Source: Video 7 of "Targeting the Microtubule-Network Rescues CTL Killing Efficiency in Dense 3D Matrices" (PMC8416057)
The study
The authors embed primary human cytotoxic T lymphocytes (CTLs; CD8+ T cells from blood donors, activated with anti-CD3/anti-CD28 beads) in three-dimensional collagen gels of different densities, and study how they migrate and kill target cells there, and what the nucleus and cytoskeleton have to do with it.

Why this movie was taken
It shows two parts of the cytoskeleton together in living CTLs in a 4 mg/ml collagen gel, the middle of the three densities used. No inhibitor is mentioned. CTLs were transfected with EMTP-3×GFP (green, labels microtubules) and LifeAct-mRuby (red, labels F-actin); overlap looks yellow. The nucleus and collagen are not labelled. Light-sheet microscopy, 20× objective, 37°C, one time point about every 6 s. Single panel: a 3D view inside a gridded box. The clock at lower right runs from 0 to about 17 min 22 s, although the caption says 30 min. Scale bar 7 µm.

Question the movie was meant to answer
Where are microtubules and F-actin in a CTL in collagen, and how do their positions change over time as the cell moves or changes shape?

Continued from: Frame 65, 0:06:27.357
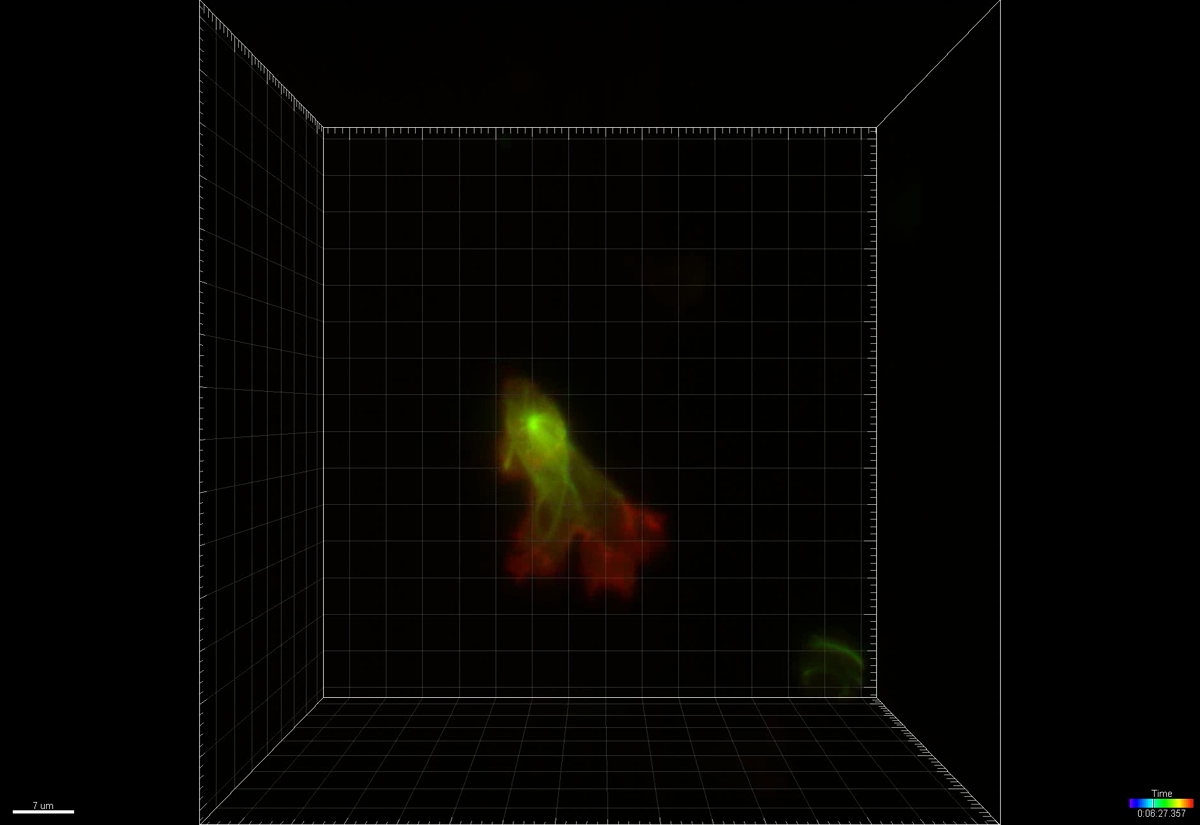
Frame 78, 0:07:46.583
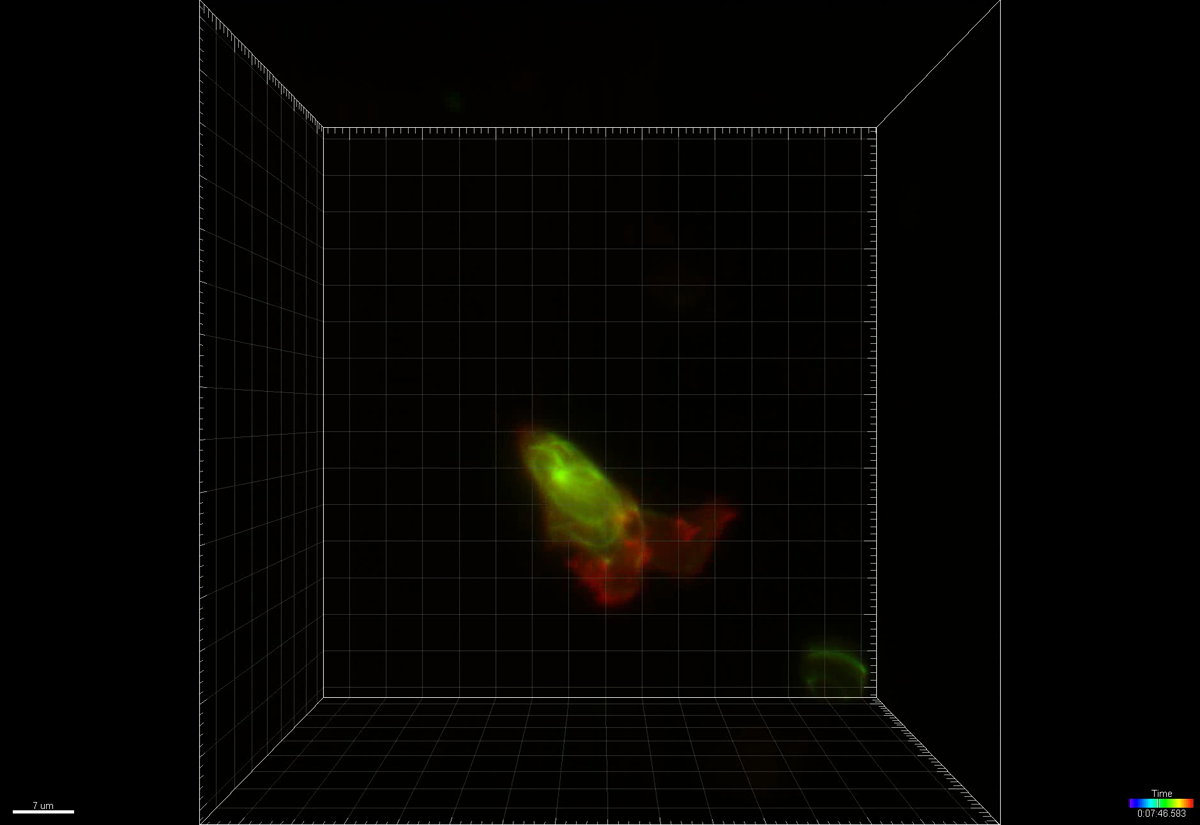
The upper CTL abandons the lobe that held its microtubules and pulls its body toward the F-actin-rich branch. Over about 50 s the losing lobe shrinks by 4–5 µm, its EMTP-labelled bundles bending into arcs as it merges with the body. This argues against my suggestion that microtubule entry stabilises a branch: the microtubule-poor one survives.

The probable centrosome advances about 7 µm, half of it in the first 24 s, and the rear follows by about 6 µm. The surviving lobe barely advances, but grows a side arm about 8 µm toward a pointed, LifeAct-bright tip, almost free of microtubules.

The long bundles become a compact, blunt-fronted cage with loops behind the focus, which stays in its rear part. The presumed nucleus may have advanced into the former neck, with the centrosome trailing as is usual in T cells. LifeAct-bright patches where the cage meets the protrusions could be cortex around the next constriction, or ruffles.

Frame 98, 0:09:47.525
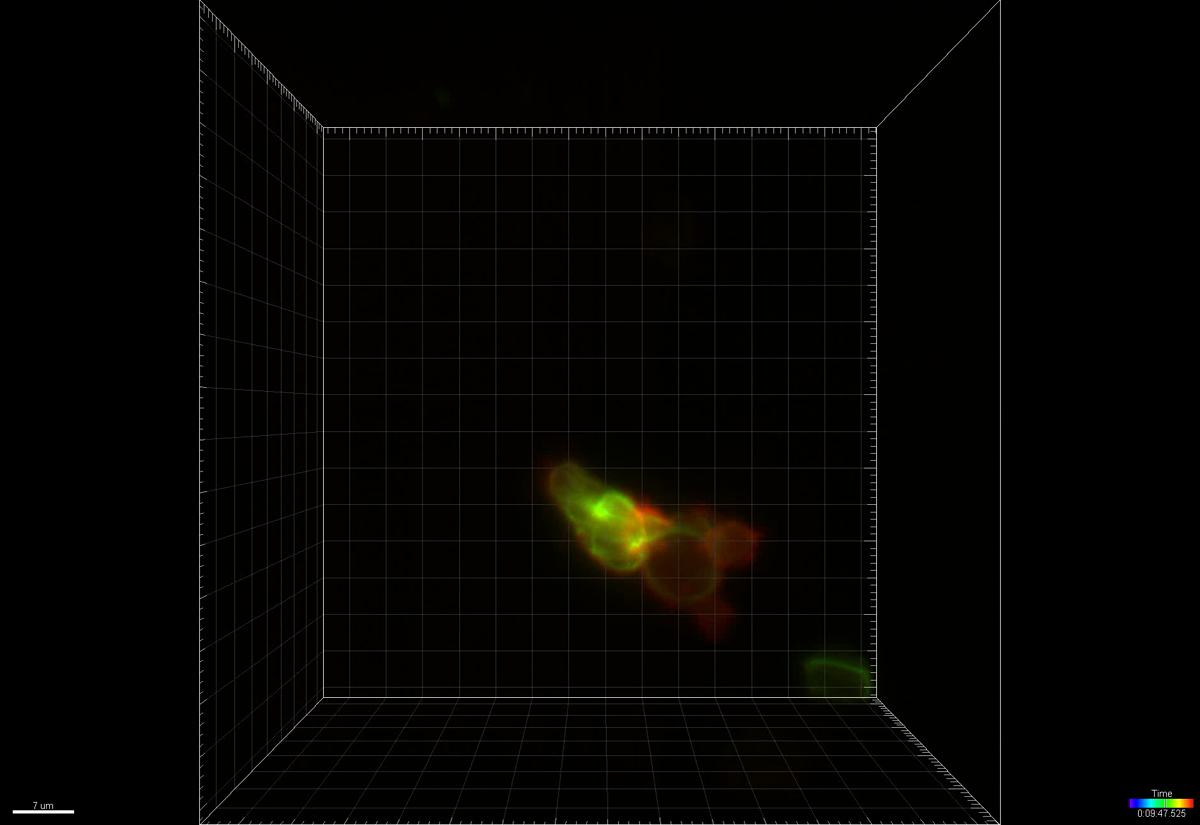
The upper CTL narrows its choice again: it withdraws the main lobe of the branch it had just favoured and inflates that branch's side arm into a smooth, rounded lobe about 8 µm wide, joined to the body by a narrow neck. The withdrawn lobe, microtubule-poor until now, shrinks to a spike at its margin while EMTP-labelled arcs outline its collapsing core, and is gone within about a minute. Few microtubules therefore do not guarantee a branch's survival. The probable centrosome then nears the neck, gaining about 6 µm overall while the rear follows by about 5 µm. The LifeAct-bright neck shifts by less than 2 µm, so a constriction around fixed, unseen fibres now looks likelier than ruffles.

The microtubule cage becomes compact, leaving a dimmer rear knob, while EMTP-labelled bundles pass through the neck and curve around the round lobe. In the study's companion movie of a CTL with a labelled nucleus at the same gel density, the nucleus pinches into two rounded lobes for about 4–5 min, so this ring might enclose part of a nucleus squeezing through. It might equally trace the cortex of a lobe inflated by rear contraction.

Ahead, ragged protrusions give way to blunter ones, and a new microtubule-poor lobe emerges about 4 µm sideways in the last 18 s, so microtubules again follow the F-actin-rich front.

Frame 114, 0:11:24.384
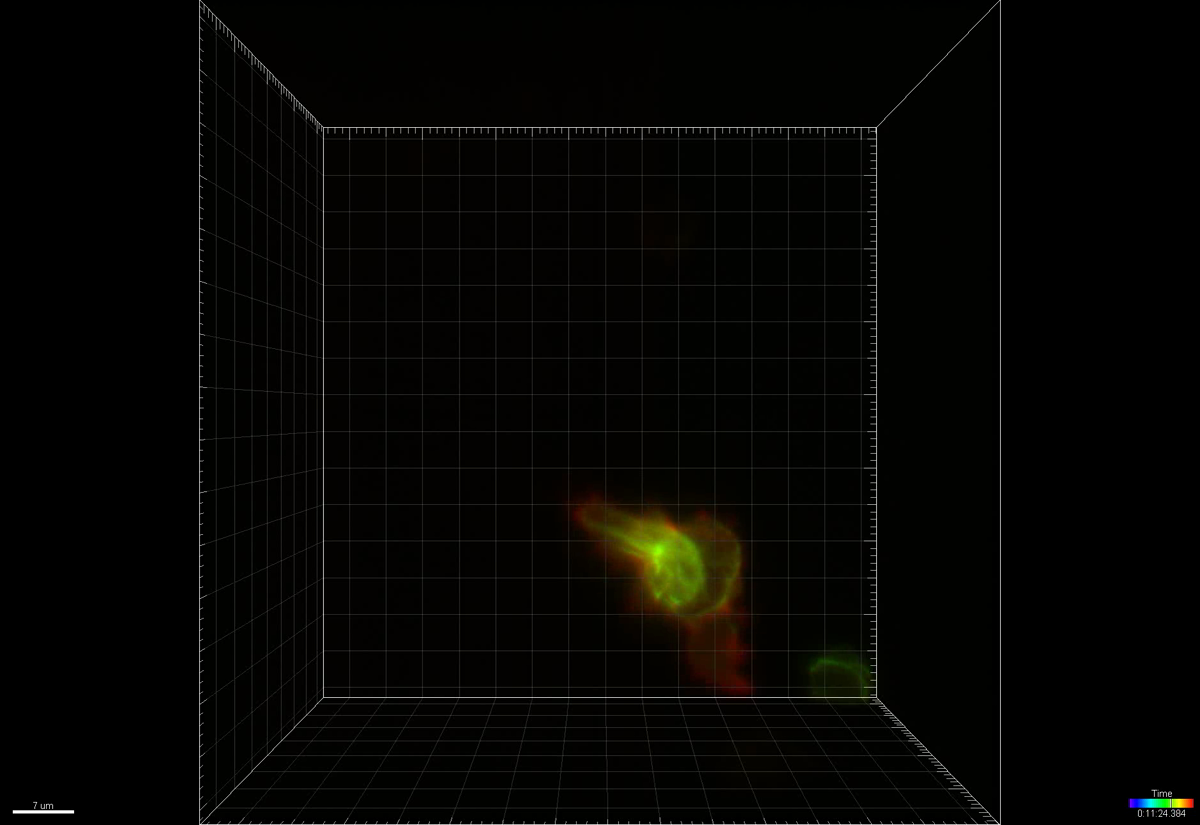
The upper CTL hauls its microtubule system through the constriction, then settles into a compact body with a slender tail. A second EMTP-bright spot already marks the neck; the probable centrosome closes on it at about 3.5 µm/min, then about 6 µm/min, until the two merge and bundles fan out on both sides like an hourglass. The share of EMTP signal beyond the neck climbs from under a fifth to about half in 65 s, then to three-quarters in the next 18 s. The focus gains about 8 µm overall, the rear about 5 µm. The rear knob collapses into the tail, still threaded by EMTP-labelled bundles.

LifeAct at the neck stays bright until the cage slips through, then falls by about half within 36 s. Actomyosin squeezing or dynein pulling may drive the passage; alternatively, neck actin may push fibres apart, as a central F-actin pool does in confined dendritic cells (PMC12307229).

The compact cage now lies against the round lobe, whose dim, microtubule-rimmed interior persists; it may hold a nucleus that passed first, or only cytoplasm.

The side lobe is absorbed within about 50 s, and EMTP-labelled arcs line its former base. The other lobe extends about 7 µm, F-actin-rich and microtubule-poor. The sphere is now partly below the imaged volume, so its changing arc says little.

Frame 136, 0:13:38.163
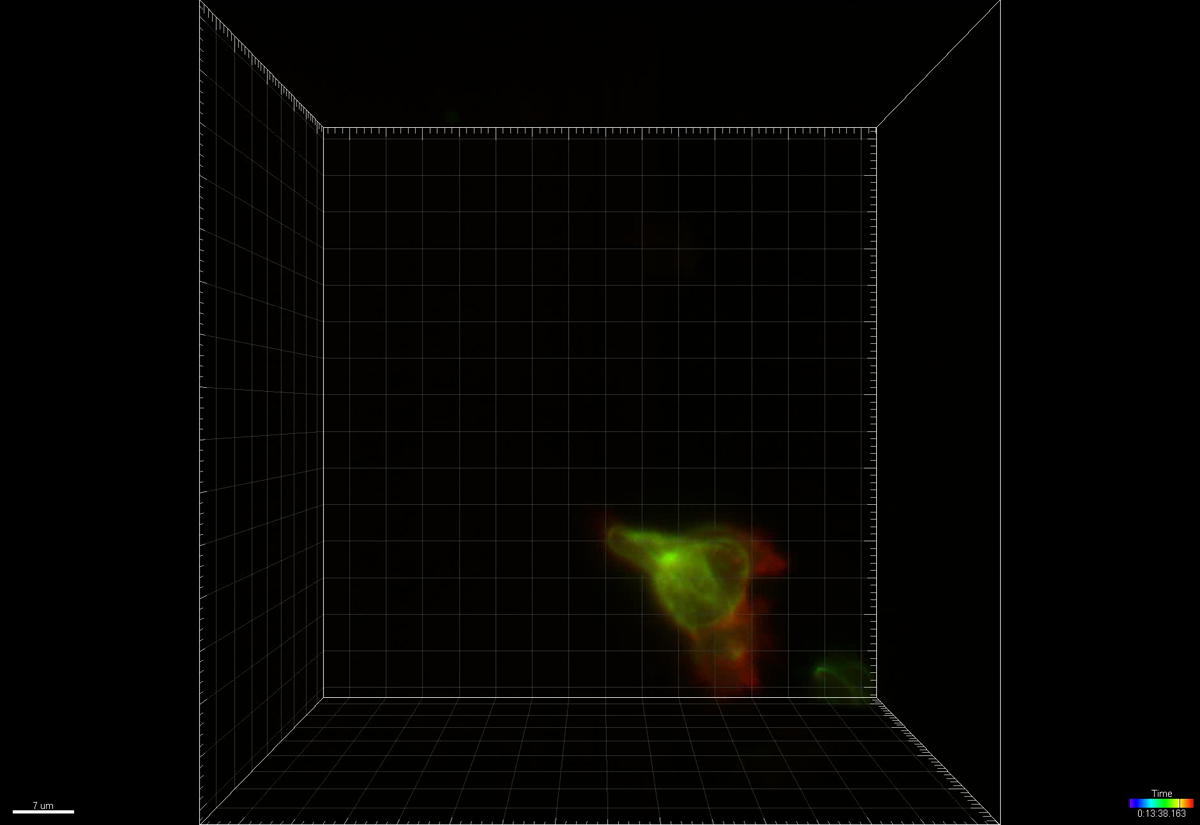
The upper CTL stalls after its squeeze: microtubules re-expand through its body while its front keeps testing routes without net gain. The probable centrosome moves only 1–2 µm and now sits where tail meets body, behind a microtubule network that has widened from about 10 to 12 µm. The EMTP-labelled area grows by about a fifth while the whole cell's projected area hardly changes, so the network spreads rather than the cell swelling. Bundles line the body's rim and trace both edges of the tail, whose tip moves up steadily by about 4 µm, shortening the tail by 2–3 µm, probably through rear contraction. The presumed nucleus may lie in the cage or in the dimmer, microtubule-rimmed compartment beside it; either would give the usual trailing centrosome.

Ahead, the F-actin-rich lobe recoils about 2 µm as a LifeAct-bright wing extends 6–7 µm beside it; the wing then withdraws as the lobe re-extends. Late on, a pointed spike grows about 4 µm from another side of the body. Faint EMTP signal enters the lobe, including one bright point, but the spike remains microtubule-poor, so actin still explores first. The sphere sinks further out of the imaged volume, which cuts into its arc.

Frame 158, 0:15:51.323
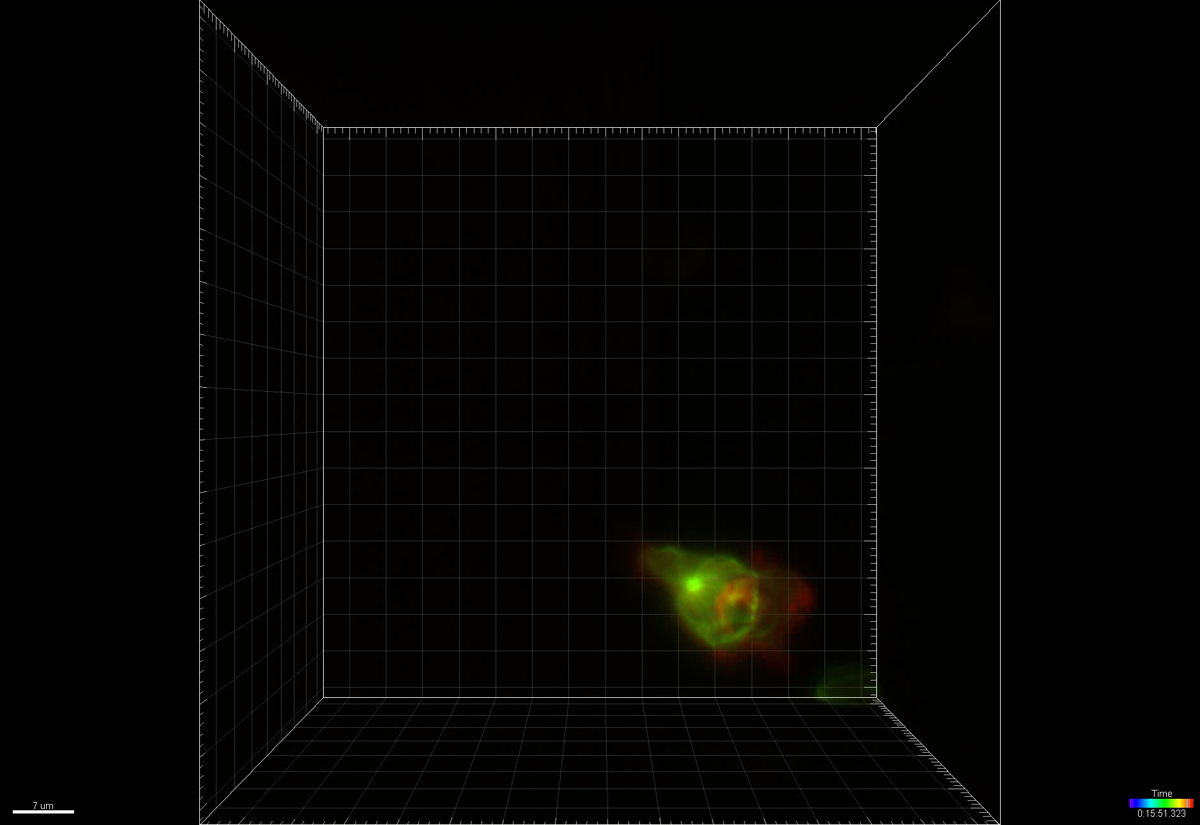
The upper CTL ends its stall by giving up the old lobe and turning toward the side where the spike had appeared. The lobe shrinks by about 5 µm over roughly 90 s, briefly outlined by EMTP-labelled arcs, and merges with the body. Beside it the separate spikes shift and fuse into one broad, F-actin-rich front that ends about 3 µm further out and has only faint EMTP signal near its base.

As the lobe collapses, a LifeAct-bright ring forms where body meets front, closing from an arc into a loop 5–6 µm across, with microtubules along it. It is probably cortex around the next constriction, seen partly face-on; a ruffle, actin around a fibre, or an actin pool pushing fibres apart, as in dendritic cells (PMC12307229), is also possible.

The probable centrosome creeps about 2 µm, then gains another 2 µm in the last 24 s, and the tail tip follows by about 5 µm. The cage becomes rounder and the cell's projected area falls by about a quarter. This fits rear contraction loading the body, perhaps with the nucleus, against the ring, or a cell turning along the viewing axis; the centrosome still trails. The sphere dims to an outline as it sinks out of the imaged volume, so its microtubules cannot be judged.

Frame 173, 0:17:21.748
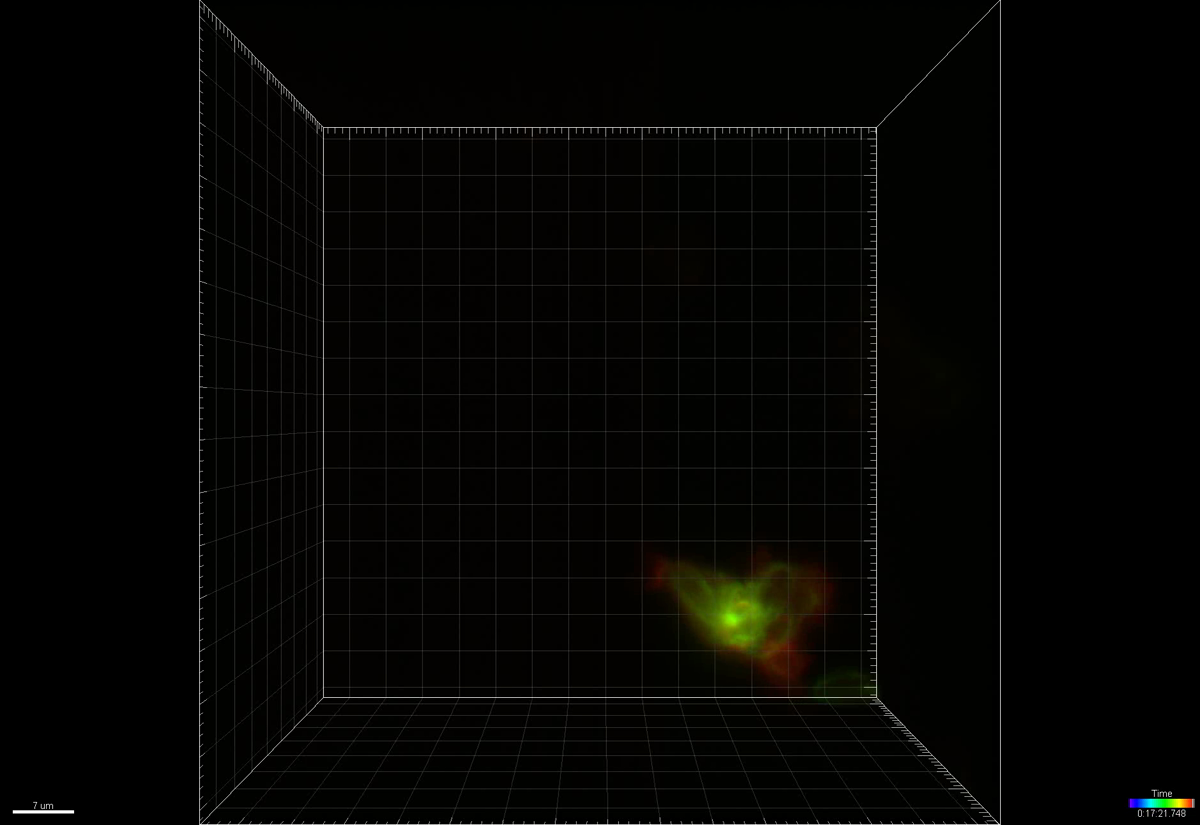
The upper CTL loads its new front with microtubules and draws its probable centrosome up to the ring where body meets front. F-actin again acts first: within about 30 s the front flares into pointed, LifeAct-bright corners with an inward-curving edge between them, as if caught on unseen fibres. EMTP-labelled arcs then spread into it, ending as loops inside a rounded lobe, while the other corner stays microtubule-poor.

The focus advances about 6 µm, slowing at the end, but the tail tip follows by only about 2 µm, so the part behind the focus lengthens. Rear contraction alone therefore explains this step poorly; dynein pulling or forward cytoplasmic flow may contribute. The LifeAct ring shrinks to a small loop beside the focus, and the round cage gives way to a waist, consistent with a second squeeze beginning. Whether the nucleus has passed cannot be told.

The movie ends mid-passage, with the recurring order intact: actin explores, microtubules enter later, and the centrosome moves through intermittently.

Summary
These CTLs crawl through collagen by extending F-actin protrusions, then contracting and drawing the microtubule-caged body after them. The one CTL followed throughout moved its probable centrosome about 45 µm (projected) in 17 min, after allowing for roughly 7 µm of slow sample drift, in fits and starts. By 0:30 its microtubule-poor lobe proved to be the front. From 0:55 to 3:14 it tried and abandoned side protrusions while the body closed on the neck. Its front forked by 5:03. It withdrew one branch by 6:27, then by 7:47 dropped a branch holding microtubule bundles for a microtubule-poor one; within another minute it withdrew that branch's main lobe too and inflated its side arm. Between 9:48 and 11:24 the centrosome and cage passed a LifeAct-bright neck, leaving a slender tail. The cell stalled until about 13:38 while its microtubules re-expanded, turned toward a new front by 15:51, and was loading it with microtubules at 17:22. Unseen fibres and the unlabelled nucleus probably set this stop-and-go rhythm. The second CTL withdrew its microtubule-rich rear and left the imaged volume by about 5 min.

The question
The movie answers this clearly for the main arrangement and partly overall. Microtubules radiate from one bright focus and form a cage around the body (0:00, 1:25). F-actin dominates the protrusions and outlines the cortex, neck and tail tip (1:25, 6:27, 11:24, 17:22). As the cell moves, F-actin usually occupies a new front first, and microtubules enter later (6:27, 17:22) or line protrusions as they collapse (3:14, 9:48, 15:51). The focus begins beside or slightly ahead of the presumed nucleus and from 5:03 mostly lies in the rear of the cage. Its true relation to nucleus and fibres remains unknown, and the sequence rests on one CTL without perturbation.

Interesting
1. Microtubule content does not predict which branch survives. By 7:47 the CTL gives up the branch holding long bundles; by about 8:50 it also withdraws the microtubule-poor main lobe of the winner. In dendritic cells, local microtubule loss triggers retraction (PMC7265309), but here bundles bend into arcs as the branch shrinks. Branch choice may depend on actin, adhesion or pore size instead. The events are clear, but few. Test: score many forks with collagen imaged, and locally depolymerise microtubules with a photoswitchable inhibitor.

2. The microtubule cage is held at a LifeAct-bright neck while the centrosome keeps closing on it; near 11 min the share of EMTP signal beyond the neck jumps from half to three-quarters in 18 s, and the neck actin then fades. Constriction by actomyosin, nuclear release, dynein pulling, or actin pushing fibres apart as in confined dendritic cells (PMC12307229) could explain this. I am fairly sure of the jump, unsure of its cause. Test: add nuclear, myosin and fibre labels, and inhibit myosin, Arp2/3 or dynein.

3. The roughly 8 µm sphere beside the second CTL's rear carries curved peripheral microtubules that change course, without an obvious focus. It could be a shed, perhaps anucleate fragment, or a rounded cell; its origin is a guess, rotation could mimic remodelling, and from about 6:30 it sinks out of the imaged volume. Test: DNA, membrane and centrin labels, imaged from before separation.

